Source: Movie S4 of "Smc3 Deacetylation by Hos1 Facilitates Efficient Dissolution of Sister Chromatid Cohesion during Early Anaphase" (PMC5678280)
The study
The authors use budding yeast to ask whether Hos1, the enzyme that removes acetyl groups from the cohesin subunit Smc3, has any immediate role when sister chromatids part in anaphase. They deplete Hos1 with an auxin-induced degron and compare with wild-type cells.

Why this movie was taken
It is the HOS1 wild-type control, released from G1 arrest into medium containing the auxin NAA. TetR-GFP (green) binds tet operators inserted at three loci on chromosome XV, CEN (centromere), HIS3 and TEL (right telomere), so loci appear as green dots; the dots are not labelled by locus. Single green channel, one panel. Live imaging at 25°C; each frame is a deconvolved projection of 7 to 9 z sections 0.7 µm apart. Frames are 4 s apart, 162 frames (about 11 min). No clock or scale bar is visible in the frames supplied.

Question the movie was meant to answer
How do the marked chromosome loci move during anaphase, and with what timing?

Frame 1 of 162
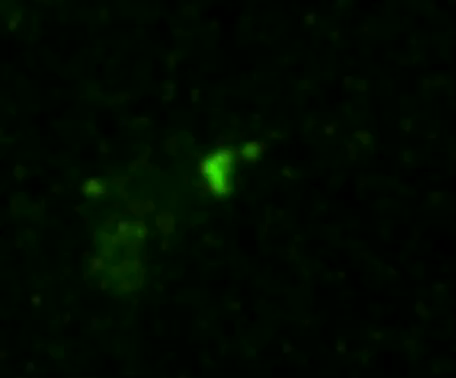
This budding yeast cell carries TetR-GFP bound to tet arrays at the centromere, HIS3 and right telomere of chromosome XV, marking three points along one long arm. After replication, cohesin rings hold the sister copies together while kinetochore microtubules pull the sister centromeres toward opposite poles. At anaphase onset, separase cleaves cohesin's Scc1 subunit and the elongating spindle carries the centromeres apart; the arms follow from centromere to telomere. Cohesin that has acquired Smc3 acetylation in S phase is deacetylated by Hos1 once released from chromosomes. The experiment asks whether Hos1 also matters acutely as arms disjoin, and this cell, presumably the HOS1 control, supplies the normal timing.

The cell probably has already entered early anaphase. Two weaker, similar foci lie on either side of a much brighter elongated cluster, as expected if the sister centromeres have split while the HIS3 and telomere loci of both sisters remain together, too close to resolve. The cluster lies nearer one focus, so the unseparated arms may not be midway between the poles. Locus identities are inferred, and without a cell outline or spindle marker the outlying foci cannot yet be proven to be sisters. The diffuse patch beside the other focus is probably unbound TetR-GFP in the nucleoplasm, which would place most of the nucleus on that side; autofluorescence remains possible.

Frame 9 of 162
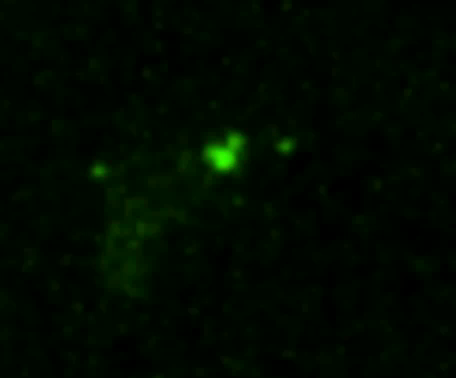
The spindle is probably elongating, drawing the sister centromeres apart while most of the marked arm DNA stays behind. The two outer foci separate by about 17% over 32 s, which strengthens their reading as a sister centromere pair. Nearly all of the change lies on one side: the focus that began close to the cluster widens its gap to it by more than half, while the other keeps its spacing. The stretch of arm on that side is therefore probably being extended under microtubule pull, faster than the loci behind can follow.

The sister HIS3 loci may already part for a moment. At frames 2 and 3 a weaker focus flanks the bright cluster on each side, each toward its own centromere, leaving the telomeres as the probable bright centre, but the whole closes into one mass at frame 4. The focus facing the advancing centromere then resolves, merges back and reappears. Because it does not yet advance with that centromere, this is not lasting separation. The remaining cluster switches between compact and elongated within seconds, probably as flexible, still-associated arms rearrange and rotate in projection.

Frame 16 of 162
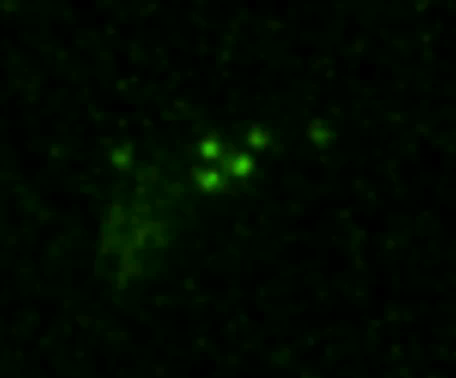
The sister arms are now coming apart beyond the centromere, in the order expected if segregation runs from centromere to telomere. The single bright cluster gives way to four foci, so with the two outer centromeres all six copies of the three loci are resolved. Two inner foci, probably the HIS3 sisters, part briefly at frame 10, close up at frame 11, then stay separate from frame 12, each on the side of its own centromere. This supports the earlier guess that the intermittent foci were HIS3 disjoining. The remaining pair, probably the telomeres, stays joined only a little longer: it begins to split into two lobes at frame 13, elongates again at frame 14, and resolves at frames 15 and 16, so its separation is still provisional.

The centromeres themselves gain only about 6%, mostly before frame 14. Arm separation therefore does not need matching spindle growth at that moment; probably tension already stored in the stretched arms draws them apart as remaining cohesin and DNA catenanes are lost. Consistent with recoil, the longer centromere-to-HIS3 gap shortens, though rotation in projection could contribute.

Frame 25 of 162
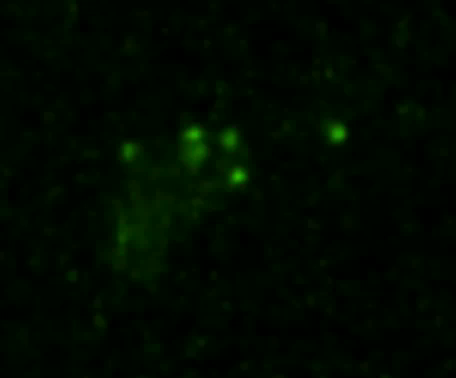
The sister arms are now resolved but have not moved poleward. Instead, the stretch between one centromere and its arm has grown. The centromeres part by only about 5%, mainly between frames 17 and 19. Over those same 8 s, the gap from the farther centromere to its nearest arm focus widens by more than half, and it reaches about 1.7 times its starting length by frame 25. The gap on the other side shrinks, so all four arm loci now sit closer to one pole, the one beside the TetR-GFP haze.

This lopsidedness is probably the normal geometry of a budding division. In budding yeast the nucleus starts in the mother cell, and loci on this same arm have been seen to enter the bud one by one after their centromere (PMC2938479). The farther centromere is then probably the one entering the bud, with its arm still in the mother's share of the nucleus. That arm probably trails under tension, held by remaining links between sisters or by drag through the narrow neck, which is not visible here.

The presumed HIS3 sisters part further at frame 17, then fall back closer together, and two inner foci nearly fuse at frame 19 before resolving again. Disjoined loci therefore still wander, and projection can make them overlap; these crossings leave HIS3 and telomere identities uncertain. The earlier recoil reading weakens: arm extension fluctuates and is not simply released once loci split.

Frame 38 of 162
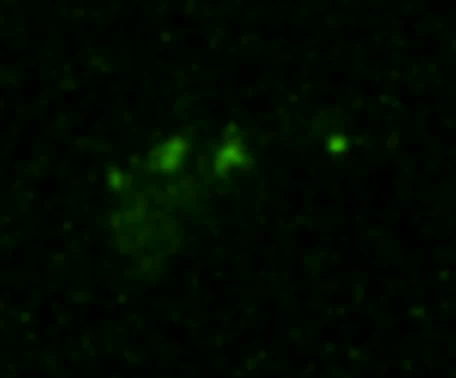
The four arm loci now behave as two units, probably the HIS3 and telomere loci of each sister: one pair nearer each centromere. Through frames 25 to 34 the pairs keep a nearly steady gap while their members tumble and overlap, which suggests that each distal arm moves together as flexible chromatin. Centromere distance also holds level, so the spindle probably pauses or grows too slowly to detect in projection.

Movement resumes after frame 34. The centromeres part by roughly 8% over 16 s, and the pairs first approach one another at frame 36, then spring apart to nearly twice that gap by frame 38. Most of this comes from the pair nearer its pole, which catches up with its centromere. Loss of a last sister link could explain this, but wandering or rotation could too. The foci smear at frame 38, probably because they move during the z-stack.

The other sister's arm still trails near mid-spindle, its long stretch to the centromere largely unrelieved, so segregation remains asymmetric.

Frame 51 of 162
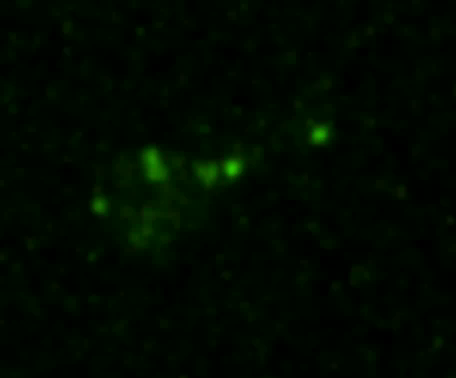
The spindle and arms are in a slow phase: the sister chromatids stay disjoined but make little further poleward progress. The centromere-to-centromere distance fluctuates and ends only 3 to 4% longer, while the spindle axis swings modestly. The wider gap between the two arm units gained by frame 38 persists, so that step was probably a real advance in segregation rather than a brief wandering of loci. It does not yet show that a last sister link was lost.

Each arm unit closes into one bright focus by frame 40, then reopens into two, one unit by frame 45 and the other at frame 49, strengthening the view that each holds one sister's HIS3 and telomere loci. The first opens mainly across the spindle, suggesting slack, folded chromatin. The second opens more nearly along it by frame 51, its leading focus probably HIS3 and its trailing one the telomere. Its long centromere gap shortens only slightly at the end, so the sister whose centromere is probably in the bud still lags, its arm yet to make the passage through the neck.

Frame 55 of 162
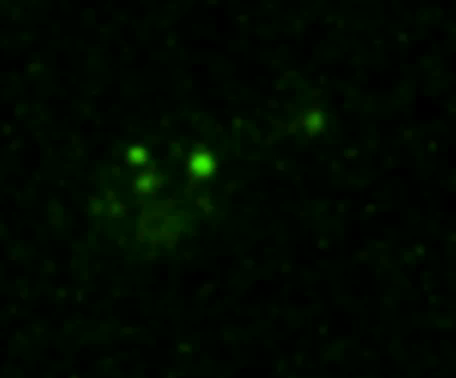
The sister chromatids make no net poleward progress, but the lagging sister's arm rearranges sharply. Its two arm loci stay separate along the spindle through frame 53, then collapse within 4 s into one much brighter focus that persists through frame 55. The leading locus, probably HIS3, falls back onto the trailing one, probably the telomere, lengthening its gap to the centromere by about a quarter. Steady poleward towing would not do this. Probably the distal chromatin folded back elastically, although drag or a remaining link, or rotation in projection, could contribute. The slight shortening of this gap noted at frame 51 was therefore a fluctuation, not the start of catching up.

In the other sister, the arm loci spread mainly across the spindle until frame 53, then partly close again, consistent with a slack, flexible arm. Its centromere fades and looks split at frame 55, probably through motion or defocus. Centromere separation is otherwise nearly level, so spindle growth does not explain these rearrangements.

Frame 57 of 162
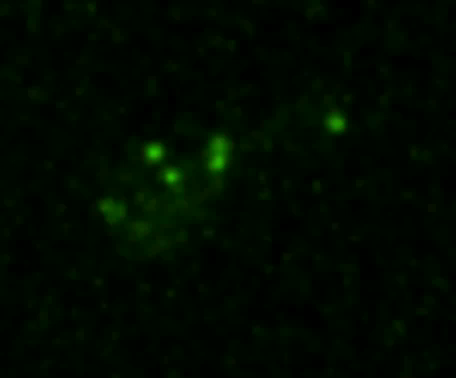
The two arm loci of the lagging sister part again, but that sister gains no poleward ground. Its single bright focus persists through frame 56, then opens at frame 57 into two dimmer foci lying mainly across the spindle rather than along it. The earlier brightening was therefore two loci overlapping, probably HIS3 and telomere, not extra TetR binding. The gap to this sister's centromere stays long and almost unchanged, so the locus that fell back has not been towed forward again. The distal arm is probably slack and reorienting thermally, while the stretch nearer the centromere stays extended, though rotation could contribute.

In the other sister, the arm loci keep about the same spacing while their axis swings, and one turns inward toward the lagging arm, as expected for a flexible chromatin segment. That sister's centromere becomes a stronger but still lobed focus, which fits motion or defocus at frame 55. The centromeres stay about equally far apart from frame 56 to 57, giving no clear sign of spindle growth.

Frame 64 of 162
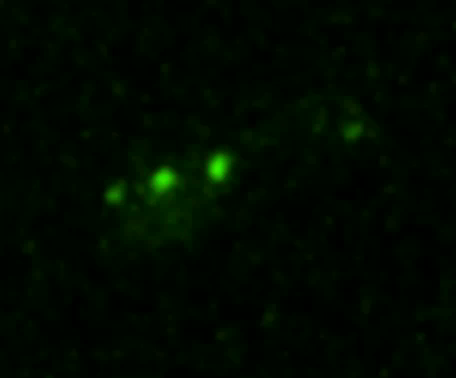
The spindle is still elongating at most slowly, and neither sister clearly pulls farther ahead. The centromeres end no more than about 3% farther apart, within their earlier fluctuation, while the spindle axis swings. Each sister's presumed HIS3 and telomere loci draw together, leaving two bright compact units by frame 64, but the gap between these units returns to its starting size. The units approach at frame 59. At frames 61 and 62, a locus lying between them makes the pairing uncertain, before two units re-form. This fits disjoined, flexible arms wandering, without evidence of a persistent tether.

The nearer arm closes on its centromere while the lagging sister's arm-to-centromere gap grows by about 15%, so the asymmetry persists.

The diffuse patch again looks like unbound TetR-GFP in nucleoplasm: its rounded outline at frame 61 has loci along one edge, and fainter haze lies near the far centromere by frame 64. Most nucleoplasm therefore probably still lies on the mother's side of a narrow neck, with a smaller part already around the bud centromere.

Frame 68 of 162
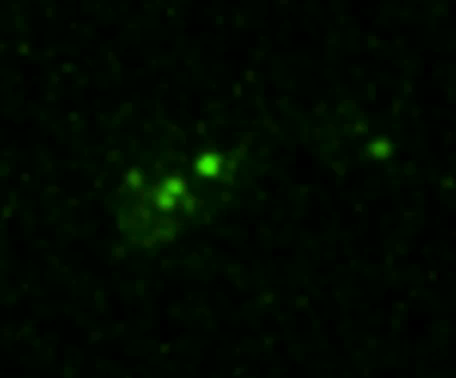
The spindle probably slides lengthwise toward the bud without elongating, leaving the sister arms behind in the nuclear lobe that holds most of the unbound TetR-GFP. The centromeres keep nearly the same separation, yet both shift in the lagging sister's poleward direction, while the haze of the larger lobe stays in place. The lagging sister's presumed HIS3-telomere unit moves slightly the other way, stretching its gap to the centromere by about a quarter, mostly after frame 66. The opposite centromere draws closer to both arm units. Whole-cell drift would not change these spacings, though tilt could contribute. In budding yeast, dynein and cytoplasmic microtubules can pull the anaphase spindle back and forth through the neck, which may be happening here. Spindle position therefore adds to the length of arm that the bud-bound sister has still to bring through, besides any drag or links.

The unit nearer its pole stays compact through frame 67, then resolves into two loci at frame 68. The lagging unit ends as one focus. Neither rearrangement shows sustained poleward recoil.

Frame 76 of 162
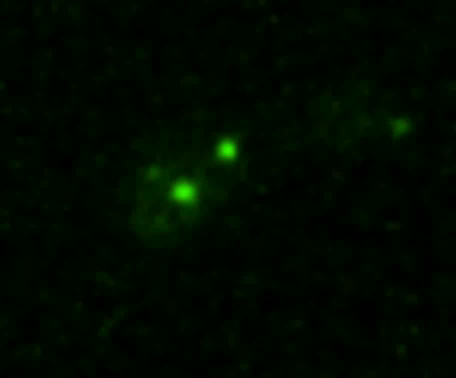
The sister arms keep rearranging without being drawn toward their poles, while the spindle holds its length. Centromere separation varies by only a few percent and ends almost where it began. The lagging sister's long centromere-to-arm gap is also essentially unchanged. The stretch gained by frame 68 therefore persists, rather than recoiling or being reeled in.

In the sister nearer its pole, the two arm loci spread apart, and around frames 71 and 72 they crowd toward the lagging unit. At frame 75 both units open roughly along the spindle, placing four arm loci in a chain, then both close within 4 s. The two units end about a quarter farther apart, within their earlier range of wandering, so I would not call this segregation progress. Such fast opening and closing probably reflects flexible chromatin moving and rotating.

Faint TetR-GFP haze recurs beside the far centromere, strengthening the picture of a nucleus already extending into both lobes, with both distal arms still in or near the larger one. The nearer centromere's dimming is probably defocus.

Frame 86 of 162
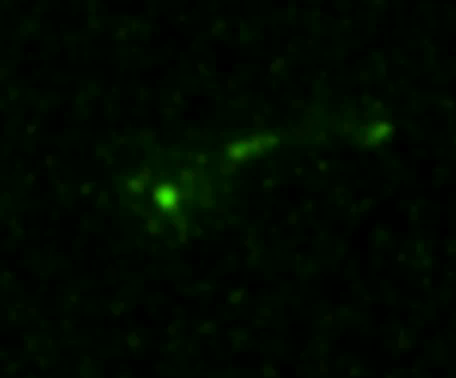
The lagging sister's arm now moves poleward, the first sustained advance since the stalled phase began, and it does so without spindle elongation. After frame 79 its leading locus, probably HIS3, emerges from the compact unit, and the two loci line up along the spindle axis. By frame 86 the leading locus has closed nearly 40% of its distance to its centromere, and the gap between the two sisters' arm units has grown by more than half. Centromere separation stays level.

Both centromeres shift back toward the mother's larger nuclear lobe, so the spindle may be sliding in reverse. That explains roughly a third of the shortening, but the arm also moves the opposite way, toward the bud. Stored tension in the stretched chromatin is probably drawing the arm in, perhaps through the narrow neck, which would align it, after drag or a residual link eased. Its dim streak at frame 86 fits fast motion during the z-stack.

The other sister's arm loci spread widely at frame 81, then close and reopen beside their centromere, as slack chromatin would.

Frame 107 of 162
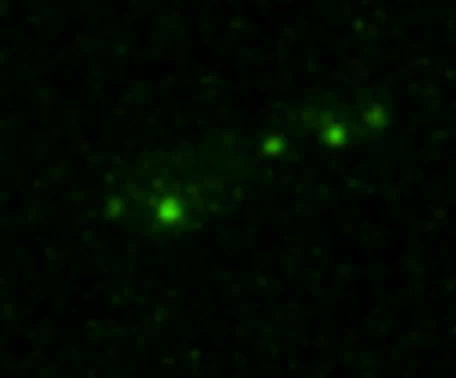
The lagging sister's arm is segregating locus by locus, HIS3 first and telomere second. From frames 86 to 97 (44 s) the leading locus, probably HIS3, closes about two thirds of its remaining distance to its centromere, then stays near it in the far nuclear lobe, probably in the bud, where TetR-GFP haze has strengthened. The trailing locus, probably the telomere, barely moves meanwhile, so the chromatin between them stretches about threefold. It then advances haltingly, falling back at frame 103. By frame 107 that stretch has shortened by about 40%, roughly two thirds of it because the telomere came forward and one third because HIS3 rocked back. The same sequence, CEN-HIS3 shortening while HIS3-telomere lengthens, has been described for this arm in other anaphase cells (PMC2938479). The pull therefore probably passes down an elastic arm whose distal end is held by drag, the neck or a remaining link.

The spindle also elongates modestly: the centromeres part by some 6 to 9%, mostly before frame 100. This comes almost entirely from the other sister's centromere moving outward, not from the one HIS3 is approaching, so recoil rather than towing probably carries HIS3. That outward movement widens the other sister's centromere-to-arm gap by about half, back to its size at frame 79. Its arm loci open and close between frames 88 and 92, then mostly overlap in one compact focus.

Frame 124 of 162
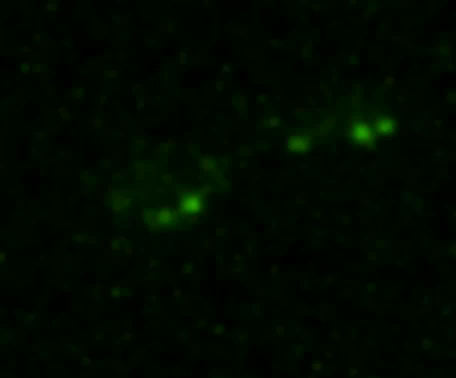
The lagging sister's distal arm is still delayed, with its telomere making only a slow, late advance. Its presumed HIS3 locus nearly reaches the centromere at frames 109 to 110 and again at frame 118 but falls back after each approach. The chromatin between HIS3 and telomere lengthens by about 40% the first time and about a quarter the second, then shortens again, because the telomere hardly moves. The arm seems to behave as an elastic chain with a mobile middle and a restrained end.

The telomere-to-centromere span stays near its starting length until about frame 116, then shortens by some 15%. Centromere separation shows no net growth, so arm retraction or eased drag probably accounts for this. The telomere still lies between the two TetR-GFP hazes, perhaps emerging from the nuclear bridge toward the bud.

The other sister's compact unit elongates from frame 119 and resolves into two main foci by frame 123, one turned toward mid-spindle at frame 124, as slack chromatin would. Its centromere is now too faint to place precisely.

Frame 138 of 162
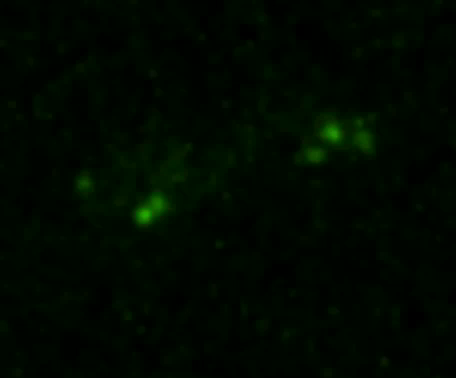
The lagging sister's telomere finally moves sharply poleward, probably as its stretched distal arm recoils. Until frame 136 that locus lagged at the inner edge of its lobe's TetR-GFP haze, its distance to the centromere shrinking only about 10 to 15%, while presumed HIS3 and the centromere jostled and partly overlapped. Then, within a single 4 s step to frame 137, this distance falls by about a third and the HIS3-telomere span by over 40%. HIS3 slips back slightly, so the two loci close on each other like a slackening elastic chain. Both distances hold at frame 138.

The lagging sister's centromere stays put during that step and centromere separation rises by only about 2%, so spindle elongation does not drive the jump. Release of drag, emergence from the narrow nuclear bridge or loss of a last sister link could. The other sister's innermost locus edges slightly inward as the telomere jumps and swings outward only in the next 4 s, bringing the gap between innermost loci to about 40% above its value at frame 136. A severed link should let both arms recoil together, so this order gives it little support; ordinary wandering of the other arm fits as well. Persistence is still untested.

In the other sister, the arm loci overlap at frames 128 and 133 and reopen, while the centromere returns as a clear focus, so its earlier fading was probably defocus.

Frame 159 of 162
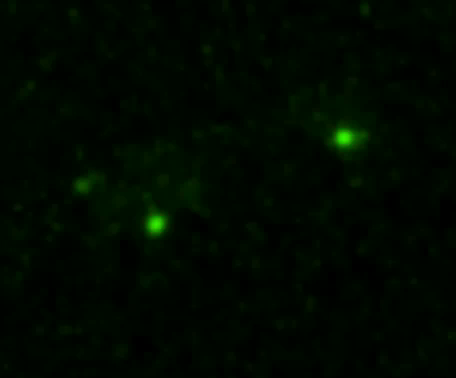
The lagging sister has largely completed its arm retraction: its telomere catches up with HIS3, and both come close to their centromere. The jump of frames 136 to 137 persists. The telomere rocks back slightly at frames 140 and 141, then merges with presumed HIS3 by frame 145 into one much brighter focus, as expected for two overlapping arrays. From frame 152 this unit also closes on the centromere, but the three loci keep opening and closing: they spread at frames 154, 156 and 158, by up to the earlier HIS3-to-centromere distance, and gather into one bright focus at frame 159. The arm is therefore retracted but still mobile, as relaxed chromatin would be.

Centromere separation does not grow, so the elastic arm probably shortened after its distal drag or last link was lost, without further spindle elongation. No locus now lies between the two TetR-GFP hazes, and haze between them has almost faded, so both marked arms are fully partitioned, probably one to the mother and one to the bud, and the nuclear bridge has probably thinned. The telomere joins HIS3 about 8.5 min after the telomeres first resolved; nuclear division itself is not shown.

The other sister's arm still opens and closes at a distance from its centromere, so full arm-to-centromere collapse is not required for separation.

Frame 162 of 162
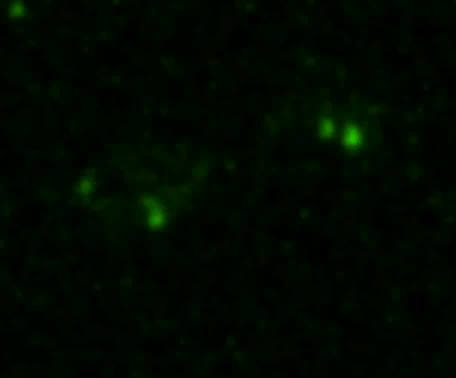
The sister chromatids stay partitioned as the movie ends, and each arm keeps fluctuating within its own nuclear lobe. In the formerly lagging sister, the bright merged HIS3-telomere unit opens over 8 s into a streak with about three lobes at frame 161. By frame 162 it has become two foci. The inner one is probably the telomere, and the brighter outer one is probably HIS3 overlapping the centromere. The inner locus drifts back toward mid-spindle but stays well short of its frame 138 lag and remains in its lobe's TetR-GFP haze. This looks like another thermal reopening of a relaxed arm, as at frames 154 to 158, rather than pulling by a sister link, though 12 s is too short to exclude one.

The other sister's arm unit opens partly toward its lobe's interior, with its centromere nearly still. Centromere separation is slightly shorter, within earlier fluctuation, so no further spindle elongation is evident.

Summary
Microtubules pull the sister centromeres of chromosome XV apart, and the arms follow as elastic chromatin once cohesin and other links are lost. The centromeres have probably already split when the movie starts. The presumed HIS3 loci part briefly in the first seconds and stay apart from 0.7 min (frame 12). The telomeres begin to split at 0.8 min and resolve at 0.9 to 1 min (frames 15 and 16). The spindle, judged from centromere separation, lengthens about 40% by 2.5 min and about 70% by 7 min, then levels off.

Disjoining does not deliver the arms to the poles. Both sisters' arm loci linger nearer one pole, in the lobe that holds most of the TetR-GFP haze and is probably the mother's. The other sister, probably bound for the bud, keeps a stretched arm. Its HIS3 locus advances from about 5.2 to 6.4 min. Its telomere then follows haltingly, losing nearly half its distance to the centromere by 9 min, jumps poleward within 4 s (frames 136 to 137), and joins HIS3 by 9.6 min. That arm then opens and closes beside its centromere without further spindle elongation. Meanwhile the haze becomes shared between two lobes and fades between them. The mother's arm stays slack and fluctuating.

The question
The movie answers partly. In this cell the loci segregate in order, centromere, then HIS3, then telomere, both in first lasting separation (frames 1 to 16) and in the bud-bound sister's poleward movement (frames 79 to 145). The same order, with each stretch of arm extending and then recoiling in turn, is known for this arm in other cells (PMC2938479). Movement is discontinuous: splitting takes seconds, but the bud-bound telomere needs about 8.5 min more to join HIS3 near the pole, through pauses, setbacks and a recoil. HIS3 and telomere identities are inferred from order and blur whenever foci overlap, and two-dimensional projection affects every distance. Centromere splitting is not seen, so timing from anaphase onset is unknown. The companion cell has the same one-sided layout, but its bud-bound arm loci reach their centromere only at about 13 min of its own movie. That fits this cell being the control, but starting points differ and one cell of each cannot show normal variation or Hos1's role.

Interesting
The arms segregate unequally, probably because of the bud. The arm cluster starts nearer one centromere, yet by frame 25 that sister has the longer trailing arm and lags for about 8 min. Its lobe gains TetR-GFP haze only as the nucleus extends into it, as expected if its arm must travel from mother to bud. I am confident of the asymmetry and fairly confident of the mother-bud reading; spindle sliding, neck drag or a remaining link could lengthen the delay. Marking spindle poles and bud neck, with and without dynein, would separate these.

The bud-bound telomere's jump at frames 136 to 137 occurs without matching spindle elongation, suggesting stored tension released from a last link or drag. The other sister's arm moves outward only 4 s later, which gives a severed link little support. I am fairly confident of recoil but unsure what let go. Residual cohesin is known to oppose separation in early anaphase (PMC2938479). Reducing topoisomerase II activity, or cleaving residual cohesin with TEV protease during anaphase, would show whether catenanes or cohesin set this delay.

HIS3 repeatedly nears its centromere and falls back while its telomere hardly moves (frames 107 to 124), suggesting a tethered or dragged distal end. Confidence is moderate because of projection. Condensin is known to be needed for arm recoil in anaphase (PMC2938479). Three-dimensional tracking with differently coloured loci, with condensin depleted in anaphase, would test whether it also drives this rocking.

